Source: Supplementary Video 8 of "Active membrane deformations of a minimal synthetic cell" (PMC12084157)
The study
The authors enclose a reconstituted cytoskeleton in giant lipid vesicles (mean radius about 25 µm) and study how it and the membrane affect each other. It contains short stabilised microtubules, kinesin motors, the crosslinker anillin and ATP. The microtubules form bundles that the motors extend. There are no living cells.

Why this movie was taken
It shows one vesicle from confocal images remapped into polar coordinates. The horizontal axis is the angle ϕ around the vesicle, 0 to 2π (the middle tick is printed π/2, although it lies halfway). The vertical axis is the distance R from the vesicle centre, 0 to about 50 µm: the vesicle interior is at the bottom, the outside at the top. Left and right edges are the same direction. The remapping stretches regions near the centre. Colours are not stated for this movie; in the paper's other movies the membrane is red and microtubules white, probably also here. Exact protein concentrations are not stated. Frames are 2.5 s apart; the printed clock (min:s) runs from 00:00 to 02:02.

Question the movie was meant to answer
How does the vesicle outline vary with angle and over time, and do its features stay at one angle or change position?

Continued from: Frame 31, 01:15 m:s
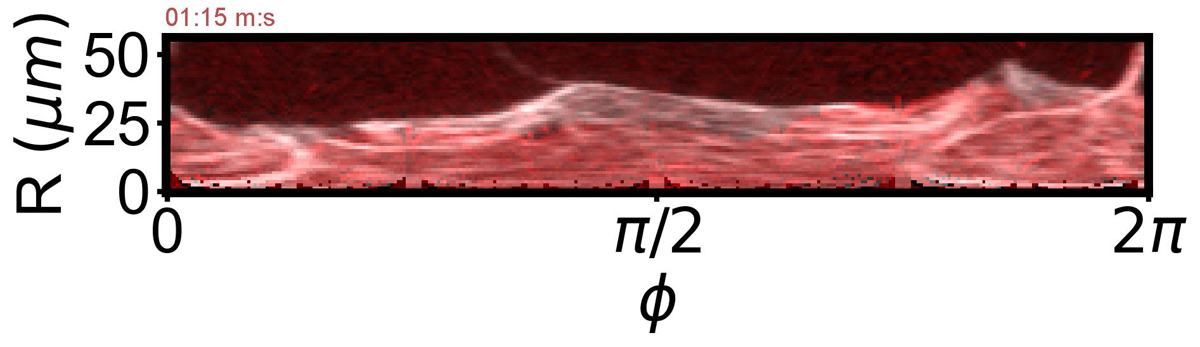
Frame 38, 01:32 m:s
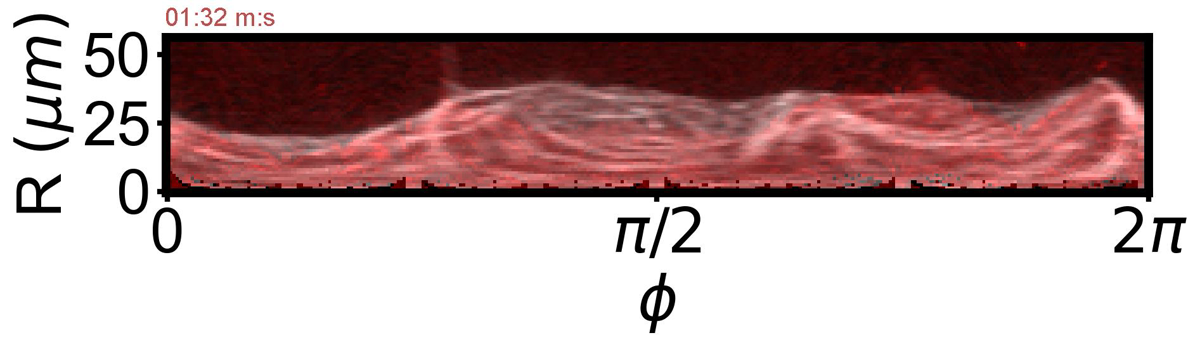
The vesicle briefly sorts itself into a smooth, two-ended shape, then loses it as its bundles rearrange. Its join-side tip first becomes a straight tube near 0.05–0.07π beside bright bundles converging toward the centre; a curled lobe appears next to it. At 01:22 the membrane beyond this lobe folds in to about 14 µm near 0.57π, between two bundle-lined horns, and fills within one frame to about 28 µm. By 01:25 the join-side tube is almost gone: Video 1 shows it dim along its length before shortening to a stub, so filaments probably left it before it retracted.

By 01:27 lobes of about 42 and 50 µm stand nearly opposite, at 0.8π and 1.75π, while both waists are only about 20 µm, so bundles probably pushed both ends apart.

The 0.8π lobe then sinks, briefly leaving a thin process, and rebuilds as a plateau of about 37–40 µm. The process at its 0.57π edge is a different one: Video 1 shows it is the old faint tube, present throughout. The opposite lobe splits, with a new tip near 1.9π lined by a bent bundle. The 0.3π trough, however, holds near 19–20 µm across three frames, so inward features can also briefly keep their direction.

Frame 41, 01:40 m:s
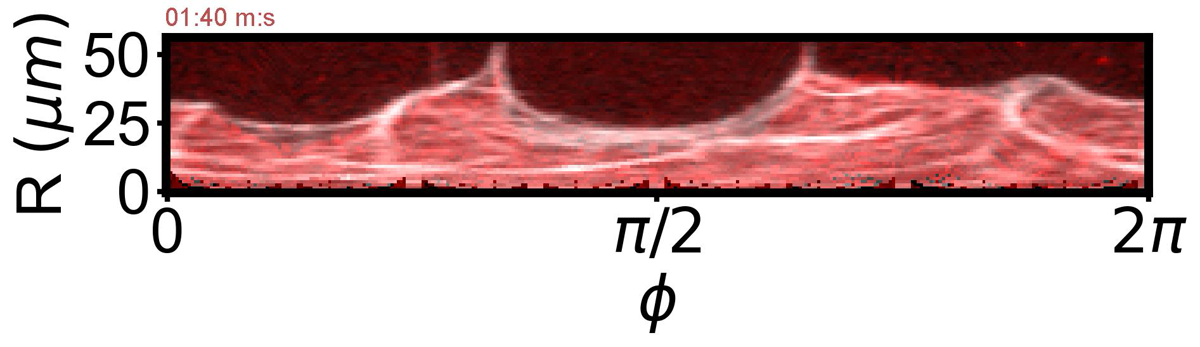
The vesicle turns its broad plateau into a flattened side between two tips, probably because a microtubule bundle has settled against that side and pushes out a corner at each end. Within one frame, peaks of about 45 µm rise near 0.76π and 1.25π. They separate, mainly in the last step, into tubes beyond the plotted range at 0.68π and 1.31π. The side between sinks from about 35 to 22 µm, close to a straight edge between the tube feet, and a microtubule band lines it. In Video 1 the two ends move from about 65 to 98 µm apart in two steps. That is over 3 µm/s even by its slower clock, well above single-motor speed, so many sliding pairs must add up along the bundle or bundle straightening contributes.

Elsewhere, a trough of about 20 µm opens near 1.7π, then fills to about 38 µm as a sharply bent bundle appears near 1.73π, perhaps buckling beneath the membrane. The 0.3π trough remains, now near 24 µm, extending its persistence to about 13 s by the printed clock. The faint streak near 0.55π is the old tube; Video 1 shows it beside the new 0.68π tube, so the two are separate.

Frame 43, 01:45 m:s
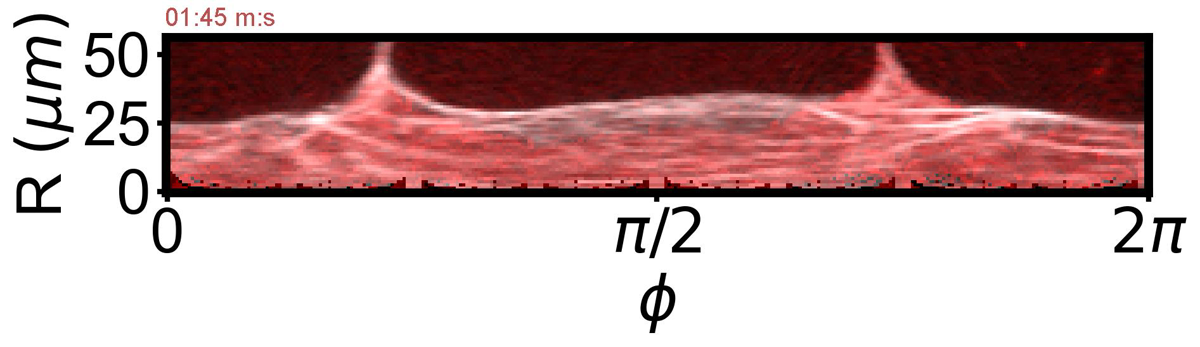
The vesicle relaxes into a lemon-like body with two opposite membrane tubes, probably because tension rounds the body while bundles still hold the tubes out. Both tubes stay beyond the plotted range and drift apart steadily, from 0.68π to 0.44π and from 1.31π to 1.47π, ending about π apart. The flattened side, about 22 µm from the centre, bulges to 29–35 µm, mostly in the last step. The vesicle's centre moves only about 4 µm, and the tube feet go from lining up with that side to straddling the body's middle, so the shape itself changed. Elsewhere, tubulin polymerised inside vesicles can also push spherical membranes into straight protrusions (PMC12078856).

The lobe near 1.8π sinks from about 42 to 30 µm as its sharply bent bundle gives way to bands spreading from the 1.47π foot, perhaps by unbending. The 0.3π trough fills to about 28 µm. Because the tubes outlast the flat side, a bundle pressed against it was probably not their only support.

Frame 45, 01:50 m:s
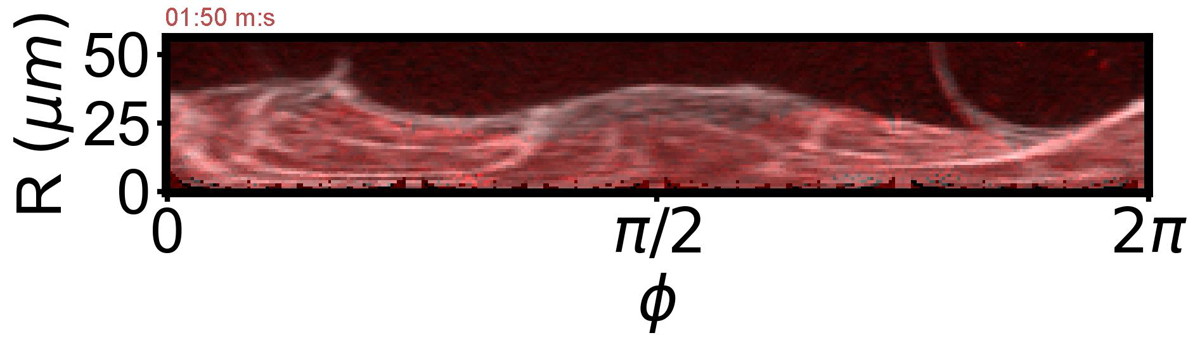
The vesicle gives up its two-tube lemon shape and stretches across the old tube axis, probably because bundles have turned toward the join. The join side first dips to about 22 µm, then jumps to about 36 µm in the last step. The opposite bulge still grows from about 35 to 38 µm, and the vesicle's centre moves only about 1 µm toward the join, so the stretch is real. A bright bundle lining the membrane near 1.75π leaves it and now runs from near the centre up to the join, well placed to push there.

The tubes part company. One drifts from 0.44π to about 0.34π and is left as a stub near 48 µm on a broad shoulder; Video 1 shows it shorten from about 50 to under 10 µm, so it retracts. Microtubules beneath that shoulder curl into nested hairpins, suggesting buckled bundles rather than axial support. The other tube stays beyond the plotted range, but its foot slides from about 1.47π to 1.7π, ahead of its outer part near 1.57π. Its filled cone disappears and the tube bends into the body almost tangentially, probably as the network drags its base.

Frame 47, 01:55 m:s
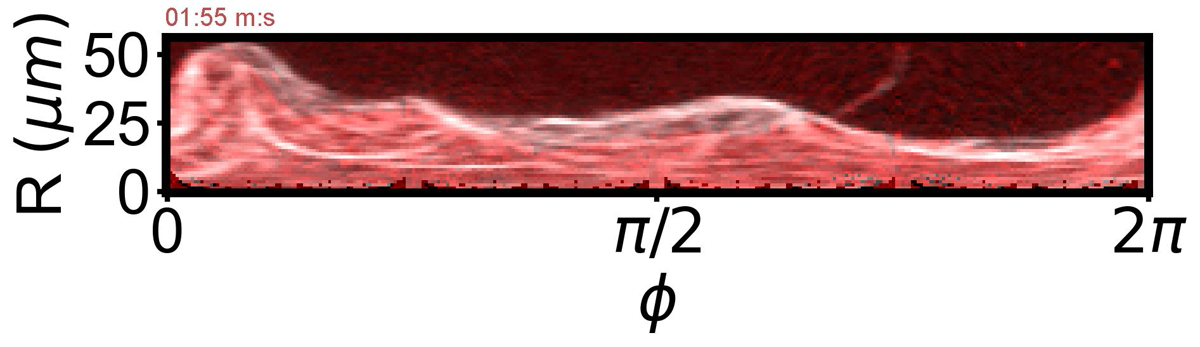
The vesicle keeps stretching along its new axis, probably because bundles on both flanks now run into the growing end and push it outward. The join-side lobe rises near 0.12–0.14π from about 38 to 47, then 54 µm, the edge of the plotted range. The vesicle's centre moves about 9 µm in the same direction, so over half of this rise is the body drifting. The opposite crest sinks only from about 38 to 34 µm, however, less than drift alone would give, so the axis lengthens by some 10 µm. The waists near 0.65π and 1.65π lose a few micrometres; fluid probably moves from them into the lobe.

The nested hairpins give way to strands converging inside the lobe. Bright bands then sweep into it along both sides, one lining the 1.7π trough, consistent with buckled bundles unbending or realigning.

The stub near 0.34π vanishes; Video 1 shows it shorten into the membrane's corner. The other tube's foot reverses, moving from 1.7π to 1.56π to 1.38π while its outer part lags near 1.5π. The tube briefly stands radial, then slants the opposite way, supporting a base dragged by the network.

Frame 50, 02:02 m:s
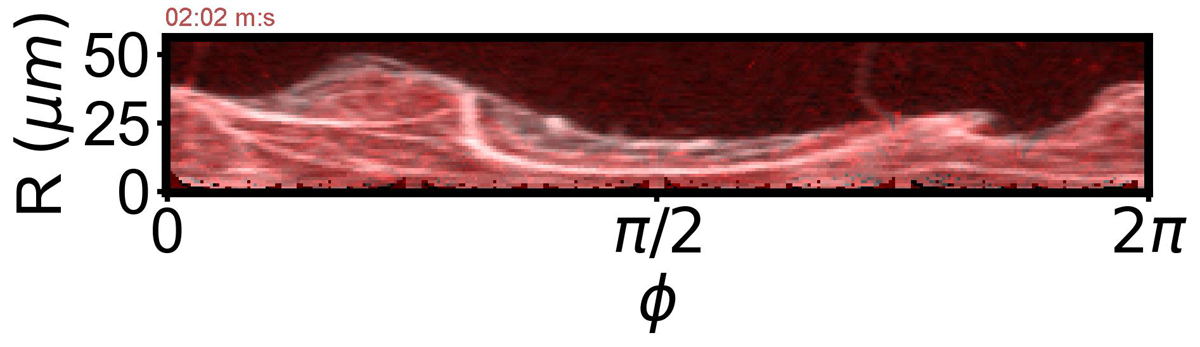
The vesicle abandons its newly lengthened axis and stretches along another, probably because bundles supporting the join-side lobe buckle and the network realigns. That lobe sinks from about 54 to 47 µm as microtubules curl inside it, then swings back to the join as a lower corner of about 38 µm. The shoulder near 0.5π meanwhile grows into a separate crest of about 50 µm near 0.4π. The new end is therefore a new lobe, not the old one sliding.

A bright bundle now runs from the new lobe's flank near 0.6π, about 8 µm from the centre, toward the tube's foot near 1.47π. Its steep U fits a nearly straight strut, well placed to push both regions. The membrane near π draws in to about 18 µm, probably releasing fluid toward the lobe.

The tube first caps a concave-sided cone near 1.32π, then its foot reverses again. A faint process also shows near 0.06π; Video 1 shows that this thin tube, ending in a bead, already stood beyond the lobe and was mostly outside the plotted range. To the end, tubes outlast lobes, but neither keeps a fixed direction.

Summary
The vesicle is a deformable membrane bag loaded by an ATP-driven skeleton. Kinesins probably slide microtubules within anillin-crosslinked bundles; these push locally, buckle and realign, while membrane tension rounds and narrows what they raise. Motor action and force are inferred, not seen directly.

The study's confocal projection (Video 1) shows this same vesicle. Its images fix three points: the map's centre stays put while the vesicle drifts around it by up to about 19 µm; the outline is a projected silhouette; and each step here spans two Video 1 frames, so by that clock real times may be twice those printed.

The vesicle never settled. One broad bulge (00:00) became three lobes (00:02), then a tall protrusion (00:15). By 00:25 two tips seemed linked by a bent band, and a brief spindle (00:42) gave way to a broad body trailing a thin tube (00:47). That tube swung back and forth, branched and split near 01:02–01:05, and lasted as a faint process until about 01:40. The vesicle cycled between rounder and two-ended shapes: a deep fold at 01:22, two lobes at 01:27, flat-sided at 01:40, lemon-like with opposite tubes at 01:45. It stretched toward the join by 01:55, then along another axis by 02:02. Bundles alternated between near-straight bands and loops or hairpins. Remodelling continued to the end, though outline changes per Video 1 frame were about 30% smaller in the last quarter than in the first.

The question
Partly answered. The outline clearly varies with angle: features range from roughly 10 µm to beyond the plot, with one to three main lobes usually present. It also changes with time. Around the map's centre, the outline's correlation with itself falls to about 0.7 after one step and 0.5 after two; measured about the vesicle's own centre it falls to about 0.55 and 0.15, so part of the apparent memory is only the body's off-centre position. Features hold an angle briefly, such as the 0.3π trough for about 13 printed seconds. Tubes last longer but drift and reverse (00:47–01:40; 01:40–02:02). Some lobes turn through 0.2–0.4π while reshaping (00:02–00:10), whereas others collapse and new ones form elsewhere (02:02). Neighbouring features can turn in opposite senses, and there is no steady travelling wave or uniform rotation.

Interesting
1. Tubes outlast lobes, and their feet move separately from their outer parts (00:57, 01:50–01:55). The network may drag a filament-supported base while the tube lags; dimming before retraction (01:22–01:25) suggests filaments leave first. Moderately sure; fast 3D imaging with separate membrane and microtubule channels, plus laser cutting of the foot, would test it.

2. Some membrane shifts reach about 20 µm in one step (00:00–00:02), several micrometres per second by either clock and faster than kinesin clusters in similar bundles (about 0.3–0.6 µm/s, PMC9730755). Buckled bundles may store and suddenly release elastic energy. Low to moderate confidence, because sliding pairs can add up and drift contributes up to about 9 µm per step; image faster in 3D and vary ATP. Elastic release should depend less on ATP than motor-driven build-up does.

3. Stretched shapes often accompany near-straight bundles, and their loss accompanies loops (01:05–01:10, 01:55–02:02). Buckling may repeatedly reset the vesicle's axis. Moderately sure of the association, less of its cause; correlate 3D bundle curvature with outline changes, and vary osmotic tension and anillin concentration.

